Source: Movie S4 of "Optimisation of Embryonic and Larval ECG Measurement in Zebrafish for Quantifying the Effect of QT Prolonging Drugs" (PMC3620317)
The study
The authors set up ECG recording with a glass electrode placed on the skin over the heart of pre-feeding zebrafish, vary the recording conditions, and test whether the system can be used to screen drugs for effects on the heart.

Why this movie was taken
It accompanies the drug tests. It shows a wild-type (AB*) larva at 3 days post fertilisation, before and after 20 minutes of treatment with 100 µM pimozide added to the medium. It appears to be ordinary transmitted-light colour video with no fluorescent marker; colours are natural pigment and tissue. There is one panel, with the larva seen from the side, head to the left. The before and after clips appear to follow one another in the same file; the frame of the switch is not stated, and position and lighting may differ between clips. No clock or scale bar is visible in the first and last frames, the frame interval is not given, and many frames are duplicates. Whether this larva was anaesthetised is not stated.

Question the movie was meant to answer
Does the beating of the heart look the same or different before and after pimozide, and if different, in what way?

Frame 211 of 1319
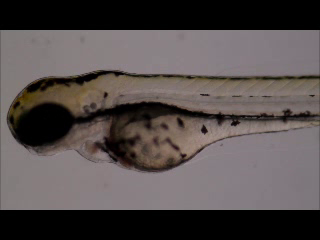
The heart of this 3-day larva is a two-chambered pump slung beneath the head against the front of the yolk. At this age, from other work, pacemaker cells at the venous inflow fire spontaneously. The impulse crosses the atrium, is delayed at the atrioventricular canal, then excites the ventricle, so each atrial beat is normally followed by one ventricular beat. Calcium entry drives contraction, and potassium currents, notably through ERG channels, repolarise the muscle for the next beat. Pimozide, a dopamine-receptor antagonist, also blocks ERG and calcium channels. It could therefore slow the pacemaker, weaken contraction, or keep the ventricle refractory so that it misses atrial beats, typically 2:1 block.

This is the untreated heart: the opening title card announces a 3-day control before drug treatment, and the larva appears directly after it. Haemoglobin in the red cells tints the heart, so blood is inside it, and the translucent pericardium shows no gross swelling that would suggest fluid backing up. The straight trunk, clear muscle segments, paired otoliths in the ear, pigmented eye and ample yolk fit a healthy pre-feeding larva. Oxygen still enters largely through the skin at this stage, so the larva can tolerate a failing heart for a while. One still cannot reveal rate, rhythm or chamber coupling; those need successive frames.

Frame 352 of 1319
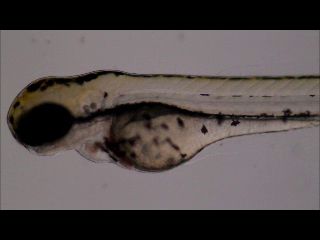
The untreated heart beats regularly, about once every 15.5 frames, making nine beats in this interval while the rest of the larva stays still. In each beat the dark, blood-tinted tissue between ventricle and yolk, probably the atrium, narrows and pales, then broadens and darkens again, and the blood tint in the chamber nearer the head, probably the ventricle, shifts in shape and density with it. Otoliths, muscle segments and yolk pigment hold their places, so this is heart motion rather than a body twitch.

The even spacing, with no dropped or extra beat, points to one steady pacemaker at the inflow. Blood tints the lower front of the yolk throughout. This is probably the common cardinal vein, which at this age drains across the yolk into the heart, so venous return appears to be reaching the pump.

The pericardial outline stays about the same, giving no sign of fluid accumulating. Regularity alone does not prove that every atrial impulse crosses to the ventricle; that needs both chambers followed through single beats.

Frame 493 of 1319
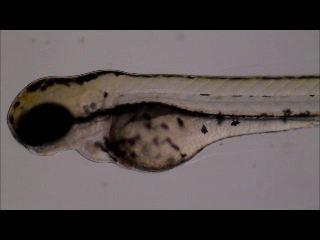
The heart keeps its steady rhythm with no drift toward failure: nine more beats pass at about 15.5 frames each, with none missed. The blood patch in the probable ventricle is compact at some moments and paler or more diffuse at others, including now, and recovers within each beat. Paling fits red cells being pushed out toward the gills and aorta in systole, and recovery fits refilling from the atrium, although rotation of the chamber could also change its tint. The dark tissue between heart and yolk narrows and broadens at the same rhythm, as expected if it is the atrium itself, emptying and refilling beneath pigment cells.

Blood does not build up progressively at the venous side along the yolk, and the pericardium keeps its contour, so output seems to keep pace with return. The trunk and ear stay still, so this is still cardiac motion, and it is still the untreated heart. Because both chambers share one period, the paler and fuller moments are phases of ordinary beats and not the alternate-beat pattern of 2:1 block.

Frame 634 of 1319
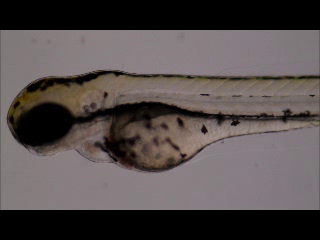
The untreated heart holds a steady state, completing ten more beats at the same spacing of about 15.5 frames. The clearest movement is at the junction with the yolk. There the dark, blood-tinted tissue, probably the atrium and inflow with overlying pigment cells, narrows briefly once per beat and spends most of the cycle broad, as expected of a chamber that fills slowly from the yolk veins and empties forward quickly. As it narrows, a dense patch of blood appears in the ventricle just beyond the junction, and the ventricle then rounds up. Now the atrium is narrow and grey and the ventricle full, the end of atrial systole.

That order, seen within single beats, fits atrial contraction loading the ventricle. Blood still tints the lower front of the yolk, so it remains available to the inflow without visibly accumulating. The pericardium is not swollen and the trunk stays still. The steadiness serves as the baseline and says nothing yet about pimozide.

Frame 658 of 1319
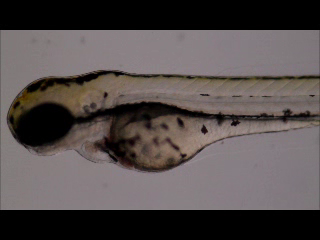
The two chambers fill and empty in alternation, as expected of a heart whose ventricle follows each atrial beat. At the start of the interval the ventricle holds a rounded pool of blood while the probable atrium at the yolk edge is narrow and grey. The ventricular pool then pales as the atrium broadens and darkens with blood. About 12 frames in, the atrium narrows again, blood gathers at the ventricular inlet, and by 15 frames the ventricle is full and the atrium narrow once more. By now the atrium is broad and blood-filled again. This strengthens the earlier atrial identification and fits atrial contraction loading the ventricle, then atrial refilling from the yolk veins during ventricular ejection.

There is one ventricular filling per atrial contraction and no sign of 2:1 block. The interval itself covers under two cycles, but its spacing of about 15.5 frames is the one held throughout this untreated clip, with about 29 evenly spaced beats and no pause.

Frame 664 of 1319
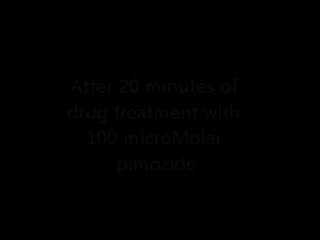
The heart is out of view here: the untreated recording has ended and a title card announces the clip taken after 20 minutes in 100 µM pimozide. This confirms that the heart followed so far, with its alternating atrial and ventricular filling, was the untreated baseline. The darkness is an edit, so it says nothing about cardiac arrest.

The drug's onset falls within the cut, so the next clip can show only the state reached. Pimozide is lipophilic, and during those 20 minutes it probably entered through the thin skin and reached the heart muscle by diffusion and in the blood. In other work on zebrafish larvae, ERG blockers slowed the heart and, at higher concentrations, made the ventricle miss every second atrial beat (PMC7844309). ERG block could therefore change both the rate and the coupling of the chambers. If calcium-channel block dominates, both chambers could slow or contract weakly, or conduction could fail at the atrioventricular canal. Comparing how often each chamber contracts, and how fully it empties, will help separate these possibilities, although missed ventricular beats alone would not distinguish a refractory ventricle from failed conduction.

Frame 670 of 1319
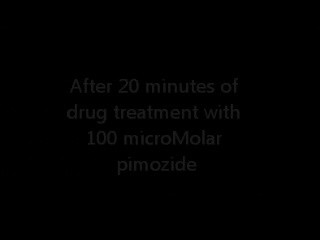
The heart is still out of view while the card announcing the pimozide clip fades in, so nothing about its rhythm can be read from this interval. These dark frames are not a pause between beats. They stand for 20 minutes of exposure, during which the heart beat many times unseen, so the movie cannot show whether pimozide acted gradually or abruptly.

The useful reference remains the untreated pattern, in which the ventricle filled once for each apparent atrial filling, with an apparent cycle of about 16 frames. A change in the ratio of atrial to ventricular beats would be the sturdier evidence of a drug effect, because it does not depend on the recording speed. A change in rate alone would be convincing only if both clips were recorded and played at the same speed, which is not stated.

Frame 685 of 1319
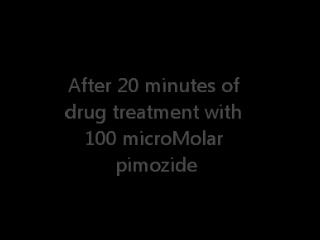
The heart is still out of view behind the card announcing the pimozide clip, so this interval adds nothing about its rate, rhythm or chamber coupling, and the untreated baseline stands unchanged.

When the larva returns, the first thing to check is whether the ventricle still fills and empties once for each atrial filling. A ventricle that stays full of blood through an atrial cycle would point to a missed beat. If both chambers slow together, the pacemaker is the likelier target. If both keep time but empty less completely, weakened calcium-driven contraction is more likely. With no untreated larva filmed over the same 20 minutes, handling, temperature or drug solvent could also contribute to any difference.

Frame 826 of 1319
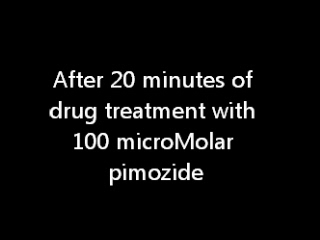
The heart stays out of view for this whole interval, with only the card naming 20 minutes in 100 µM pimozide on screen, so nothing new can be said about its rate, rhythm or filling. The untreated pattern, one ventricular filling per apparent atrial filling, remains the only observation of this heart.

The card gives the concentration in the water, not the dose at the heart muscle. Pimozide dissolves poorly in water and partitions into fat, so yolk and skin could hold much of it and the amount reaching cardiac channels is unknown. In mammalian cells it blocks ERG channels at far lower, nanomolar concentrations, so 100 µM leaves room for ERG block and for less selective calcium-channel block together. A mixed effect, such as slowing with missed ventricular beats, would therefore not be surprising, but that is a prediction for the next clip.

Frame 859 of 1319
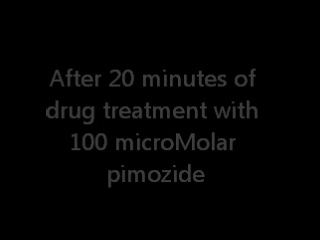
The heart is still out of view: the card naming the pimozide treatment is only fading out, so this interval shows nothing about rate, rhythm or filling, and the untreated pattern of one ventricular filling per atrial filling remains the sole observation.

The treated heart should appear next, and its first moments need cautious reading. A single still of a blood-filled ventricle could be ordinary diastole, a missed beat or a weak contraction. Only following both chambers through at least two atrial cycles can separate these. Where blood collects will also help: if the ventricle misses beats while the atrium keeps contracting, blood should probably back up in the atrium and yolk veins, whereas a slowed pacemaker would lengthen filling in both chambers while keeping them paired. Pericardial swelling would be a less certain guide. In other work, 30 minutes in the calcium-channel blocker verapamil was enough to produce pericardial oedema and venous congestion in zebrafish embryos (PMC7838705), so swelling is possible on this timescale, but its absence would not show that pumping is normal.

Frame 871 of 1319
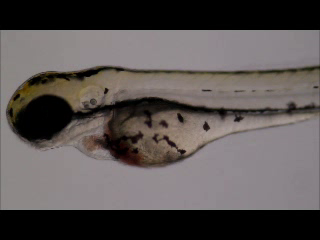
The larva is back in view after 20 minutes in pimozide, and its heart still holds blood. A haemoglobin-tinted pool marks the probable ventricle, joined by darker tissue to the atrium and inflow at the yolk edge. Nothing here shows whether the heart is beating: this one moment could be normal filling, a missed beat, a weak contraction or a stopped ventricle.

Red cells also lie densely along the lower front of the yolk, on the venous side, and tint a wider stretch of it than before treatment. If the ventricle were ejecting less, blood would probably back up there. The larva lies slightly differently and is in sharper focus than in the first clip, however, so the wider tint only hints at congestion.

The pericardium is not grossly swollen, and the eye, ear and trunk look intact, so there is no sign of general tissue breakdown. Any pimozide effect is more likely to appear in rhythm or emptying than in anatomy.

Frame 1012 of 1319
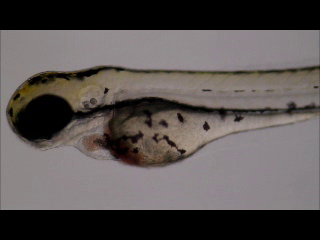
The heart is still beating after pimozide, but its rhythm has changed from evenly spaced beats to pairs. The probable ventricle contracts twice about 20 frames apart, near frames 904 and 925, then stays full and still for about 36 frames before the next pair, near 961 and 981. Untreated, it beat every 15.5 frames without a pause. Each contraction is brisk: the blood pool shrinks, a gap opens between it and the pericardium, and the ventricle refills within a few frames.

The tissue between ventricle and yolk, probably the atrium and inflow, moves with each beat but shows no clear movement of its own during the pauses, when single clumps of red cells in the ventricle hold their places. Either the whole heart pauses, because the pacemaker or its exit to the atrium fails, or an atrial beat that is weak or hidden by pigment fails to reach the ventricle. One dropped beat in three, a 3:2 block, would fit the timing. ERG block could contribute by prolonging refractoriness. Blood along the yolk does not build up progressively and the pericardium keeps its contour.

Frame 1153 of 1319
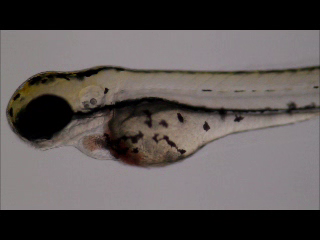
The treated heart keeps its paired rhythm. Six contractions occur, near frames 1016 and 1036, 1072 and 1090, and 1126 and 1145, with 18 to 20 frames inside each pair and about 36 frames between pairs. The interval ends in the pause after the third pair, with the ventricle full. The ventricle looks filled at most moments because each contraction is brief and the pauses are long, not because it has stopped ejecting. At each beat its pool shrinks and pales and then refills within a few frames, which argues against a ventricle too weak to empty.

The probable atrium moves with these beats and lies still in the pauses, while blood in the ventricle stays settled. The repeat of two beats and a pause is too regular for random dropped beats or fibrillation. It suggests a fixed ratio, such as two of every three impulses getting through, or a premature second beat followed by a pause. The yolk-vein blood and pericardium show no progressive change, so the drugged heart is in a stable state rather than failing further.

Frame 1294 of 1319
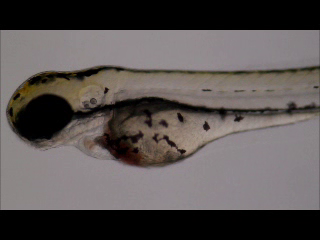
The treated ventricle still contracts forcefully, and still in pairs: near frames 1181 and 1202, then 1237 and 1258, and now at 1294 it opens a new pair. The spacing is about 21 frames within a pair and 35 to 36 between pairs, so a group of two beats repeats about every 56 frames. Now the blood pool is small and pale, with a clear gap between it and the pericardium, and the probable atrium stands out as a broad wedge, consistent with atrial refilling during ventricular ejection. This weakens the idea that calcium-channel block has simply left the ventricle too feeble to empty.

Within the pauses the ventricle and the visible edge of the atrium lie still and the red cells settle. On average over the treated beats, the ventricle contracts about every 28 frames, against 15.5 untreated, a little over half the baseline rate if clip speeds match. Because long and short intervals alternate, this is neither uniform slowing nor a steady 2:1 block. The group length is about three times 18.5 frames, as expected if one beat in three is dropped from a mildly slowed rhythm. Yolk-vein blood and the pericardium show no progressive change.

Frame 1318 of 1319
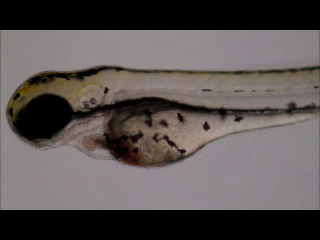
The treated heart completes one more pair of beats. The ventricle starts small and emptied, with the probable atrium a broad wedge behind it, and is full again within 3 to 6 frames. It then lies almost still until, about 19 frames after the first beat, it contracts again: the blood pool pales and its upper and lower edges draw in while the atrial tissue broadens. By the end it has refilled, as the next pause would begin.

The second contraction looks shallower than the first, and so do most second beats in this clip. After a short filling time the ventricle may hold less blood, or its muscle may not have recovered fully, as expected if ERG block prolongs repolarisation. The apparent difference is small and could come from catching the beats at different phases.

There is therefore no missed ventricular beat inside this interval; the missing beats belong to the longer pauses between pairs. Whether the atrium fires silently in those pauses, as in 3:2 block at the atrioventricular canal or in a refractory ventricle, or the whole heart waits for its pacemaker, is not resolved here. An ECG showing atrial and ventricular waves separately would decide it.

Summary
The heart of this 3-day larva drives blood forward as its atrium, fed by veins over the yolk, fills a ventricle that ejects toward the gills. In the untreated clip (frames 211–658) it beat evenly, about 29 times at intervals of about 15.5 frames, and in the stretch followed beat by beat the probable atrium narrowed just before the ventricle filled, one filling per atrial contraction. A title card covers the 20-minute exposure to 100 µM pimozide (about 661–868), so drug onset was not seen.

The treated heart (from 871) beat in pairs. Sixteen ventricular contractions were seen, about 20 frames apart within a pair, with about 36 frames between pairs. In the pauses the ventricle stayed full, its red cells settled, and the visible edge of the atrium did not clearly move. Each contraction still emptied the ventricle visibly and briefly. Two processes fit. One impulse in three may fail to reach or excite the ventricle (3:2 block), for example because ERG block prolongs refractoriness or calcium-channel block slows the atrioventricular canal. Or the whole heart may pause because the pacemaker, or its exit to the atrium, fails. The pericardium did not swell visibly.

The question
The beating looks different after pimozide: slower and grouped, two beats and then a pause, instead of evenly spaced. The mean ventricular interval rises from 15.5 to about 28 frames, so the rate falls to a little over half if both clips run at the same speed. The alternation of short and long intervals does not depend on that speed. It excludes a uniform slowing and a steady 2:1 block. The movie answers what changed in rhythm but not why: no atrial beat was seen in the pauses, yet pigment covers much of the atrium and a weak contraction could be hidden. In the companion movies that the authors label atrioventricular block, with terfenadine and haloperidol, the pauses look equally still, so this stillness cannot exclude block. One larva without a vehicle control cannot prove pimozide was the cause.

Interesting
First, the repeating group lasts about 55.5 frames, three times 18.5, and the interval within a pair (about 20) is slightly longer than 18.5. That is what gradual lengthening of conduction before a dropped beat (Wenckebach 3:2 block) would give, with an atrium slowed only mildly. A premature second beat followed by a pause could look similar. Confidence is low to moderate; an ECG, or optical mapping of voltage in both chambers, would show whether an atrial wave falls in each pause.

Second, all three companion drug clips with suspected or known ERG blockers give uneven intervals: pairs here, about 23–30 and 34–36 frames alternating with terfenadine, and about 28 and 60–65 with haloperidol, although untreated larvae in all three beat evenly every 15–17 frames. Other work reports slowing and 2:1 block in zebrafish larvae given ERG blockers (PMC7844309), so grouped beats may be a neighbouring state on the way to or from 2:1 block. Confidence is moderate for the shared pattern and low for the explanation; a dose series, compared with a selective calcium-channel blocker, would test it.

Third, red cells tint a wider part of the lower front of the yolk after treatment, and the resting ventricle holds a larger blood pool. Blood may be pooling upstream of a ventricle that ejects less often, and longer filling may partly restore volume per beat. Confidence is low because pose, focus and lighting differ; tracking fluorescent red cells in vehicle- and drug-treated larvae would test it.

